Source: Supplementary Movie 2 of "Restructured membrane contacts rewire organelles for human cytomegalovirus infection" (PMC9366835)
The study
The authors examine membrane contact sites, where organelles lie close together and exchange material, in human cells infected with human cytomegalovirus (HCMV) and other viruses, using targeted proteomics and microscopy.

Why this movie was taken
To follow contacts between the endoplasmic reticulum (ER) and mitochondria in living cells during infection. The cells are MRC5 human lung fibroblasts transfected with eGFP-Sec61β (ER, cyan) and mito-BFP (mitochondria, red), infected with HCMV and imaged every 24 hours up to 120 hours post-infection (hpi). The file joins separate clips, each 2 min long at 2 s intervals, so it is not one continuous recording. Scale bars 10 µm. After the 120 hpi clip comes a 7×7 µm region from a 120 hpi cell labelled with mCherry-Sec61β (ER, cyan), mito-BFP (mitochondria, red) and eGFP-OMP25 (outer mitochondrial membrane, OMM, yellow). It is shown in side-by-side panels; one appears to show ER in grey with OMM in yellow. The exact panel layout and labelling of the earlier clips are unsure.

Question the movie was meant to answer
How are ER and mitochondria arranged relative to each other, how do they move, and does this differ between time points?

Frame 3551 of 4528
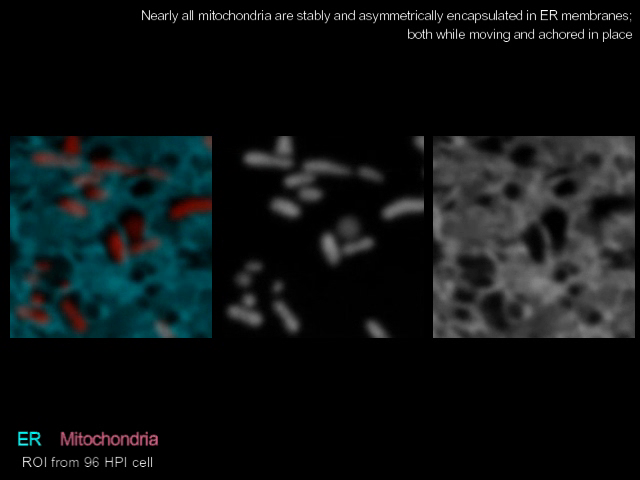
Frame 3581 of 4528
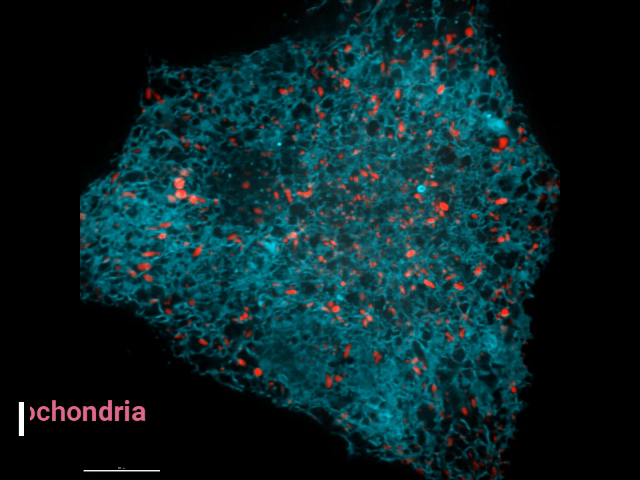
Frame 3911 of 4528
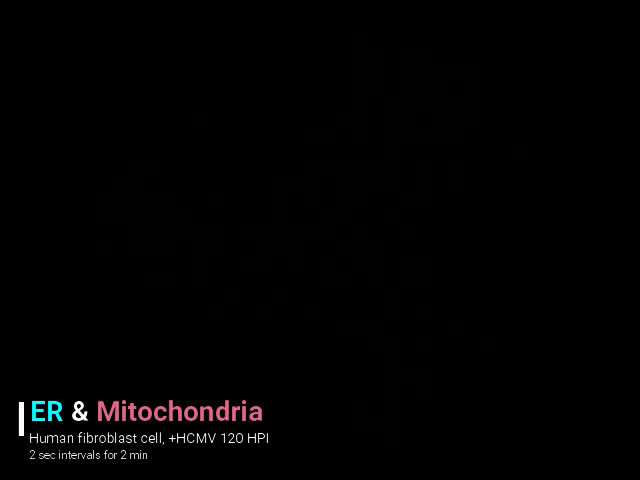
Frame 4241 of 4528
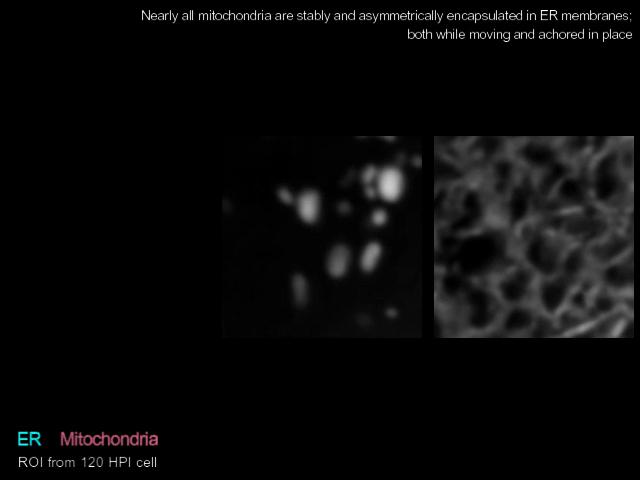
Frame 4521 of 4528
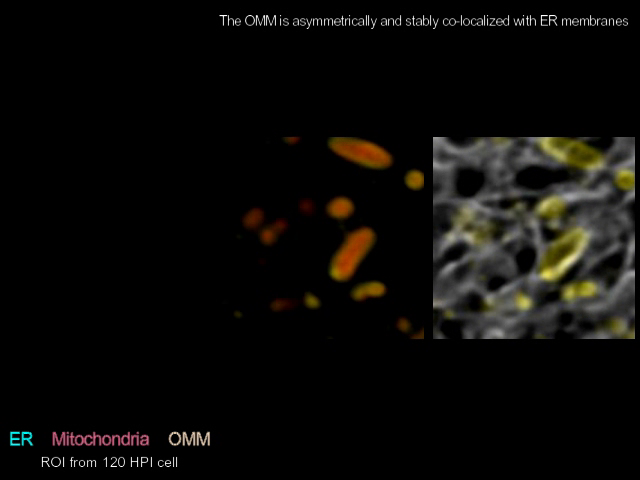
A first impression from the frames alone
Thin OMP25-positive tails with little matrix signal may be outer-membrane protrusions or nanotunnels. Seen: faint, thin OMP25 extensions project from small bodies (lower side at 4262, beside the cluster at 4391). At 4521 a very faint strand appears to run from a rounded mitochondrion to the top of the central one. They carry little or no mito-BFP. Known: mitochondria elsewhere can send out narrow nanotunnels or shed outer-membrane structures. Inference: in a fragmented population, thin membrane bridges could still connect bodies that look separate by matrix label, so matrix images would overstate fragmentation. The signal is weak, so movement during exposure, OMP25 on ER or other membranes, and deconvolution artefacts are all possible.

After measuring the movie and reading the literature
Short outer-membrane tails on mitochondria in one infected cell
In one 7 µm region of one cell late in cytomegalovirus infection, fragmented mitochondria show short outer-membrane tails and specks with little visible matrix label, which resemble known mitochondrial budding; lasting bridges between mitochondria are not shown.

What is missing comes first. There is one cell, one overexpressed outer-membrane marker and only compressed overlay video. No second marker, peroxisome label, raw channel or matched mock movie exists here, so neither cause nor link to infection can be tested.

Within that limit the first reader's tails are in the pixels. I detected 27 attached thin protrusions in 20 of 32 distinct samples. Eighteen of the 27 show almost no matrix signal; nine do carry some. They are about 0.3 µm long and near the optical limit in width. Small specks accompany them: 68 of 129 small outer-membrane objects are matrix-poor. Twenty of 67 have a partner nearby in the next sample, against 5.4 by shuffling (p=0.001), so they are not all noise; 47 of 67 have none.

At two of three bodies examined closely, a tail is present in one sample and a separate speck in another. That looks like extension, retraction or budding, but no single event is followed through. Other measurements speak against a simple budding story: specks are no closer to large mitochondria than chance (p=0.10), and 28 of 63 small matrix objects lack outer-membrane signal, so offset between colours may contribute. Specks also lie in ER-rich spots, which suits peroxisomes, reported as fragmented late in infection.

Smear does not explain the first tail, whose body moved less than a pixel, though it is not excluded at 4297; general ER bleed-through is unlikely.

The bridge is seen in one sample only. At 4521 a strand crosses 620 nm at 8-14 grey levels against about 0.1 (maximum 3) at free edges. At 4505 the gap is empty, and at 4513 the bodies are so close that edge blur would do. The strand lies beside an ER tubule, and the clip ends. A brief tether is possible; lasting continuity, exchange, and the idea that matrix images overstate fragmentation are unsupported.

The best reading, about even odds, is ordinary outer-membrane protrusion. Very similar tails and matrix-free vesicles are published with an Omp25 label in uninfected cells and in plants; what remains new is only the setting. The source paper shows this field in Fig. 2G without marking or, in passages read, discussing the tails. My searches found no report of them in this infection.

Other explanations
Probabilities are for separate structures and overlap.
1. Thin mitochondrial tubules with matrix too dim to show: about 25% for tails. For: 9 of 27 carry matrix, display is thresholded. Against: the 29 brightest specks have ratio -0.03.
2. Colour offset in focus or time: about 20%. For: 28 of 63 small matrix objects lack OMM. Against: only 2 of 29 bright specks have a red-only neighbour.
3. OMP25 on peroxisomes or other ER-associated bodies: about 30% for specks, low for attached tails. For: specks sit in ER-rich spots (ER z 0.72 at centre, 0.06 at 0.6 µm; chroma leakage may add), no excess near mitochondria, fragmented peroxisomes late in infection in the paper.
4. Nanotunnel or lasting bridge: about 5%. For: one strand in one sample (4521). Against: empty gap at 4505, 4513 not separable from blur, strand beside an ER tubule; exchange and co-movement untested as the clip ends. A brief contact tether is equally open.
5. ER bleed-through: about 5%. Bright ER away from bodies exceeds OMM 5 in 1.7% of pixels (dark ER 0.9%); very bright ER median 0, 99th percentile 12.
6. Motion smear: under 10%. Against: lower-right body moved under 1 px from 4257 to 4281 while its tail was 429 nm. For: it moved about 6 px before the 4297 tail.
7. Denoise/deconvolution blobs: about 15% for faint specks; 20 of 67 persist.

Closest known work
Nearest: PMC10998583 (opened): COS-7 cells with tdTomato-Omp25 and a matrix label; spontaneous tails extend, retract or break, some matrix-free, giving matrix-excluded vesicles. Same: Omp25-type marker, matrix-poor tails and specks. Differs: uninfected, breakage resolved, both outcomes counted. What is left as new: only the setting, one HCMV-infected fibroblast with fragmented mitochondria; no new mechanism.
PMC4713473 (opened): Arabidopsis outer-membrane protrusions and 50-200 nm matrix-free vesicles budding from tips in seconds.
PMC10215794 (opened): review; nanotunnels 90-210 nm wide, MIRO/DRP1-dependent vesicle budding from protrusions.
PMC12796351 (opened): OMP25-labelled small structures in neurons, some PEX14-positive; supports the peroxisome rival.
PMC7478960: abstract in search only.
Searches on HCMV and viral infection returned no report of such tails. Toxoplasma-induced OMM shedding is recalled from memory; checks did not return it.

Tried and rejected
First gap test measured the wrong bodies, redone. Proximity of specks to large bodies: no excess, against the budding reading. Red-only neighbour test: 2 of 29. Reverse test, matrix objects without OMM: 28 of 63, against. Bleed-through: not general. Motion: negative for 4257, not excluded for 4297. Counting 4513 as a second bridged sample: withdrawn, not separable from edge blur. Only the compressed overlay exists, black clipped to zero, colour at reduced resolution. Fig. 2G t=0 resembles samples near 4345-4353 rather than the clip's first image, so seconds per frame are uncertain.

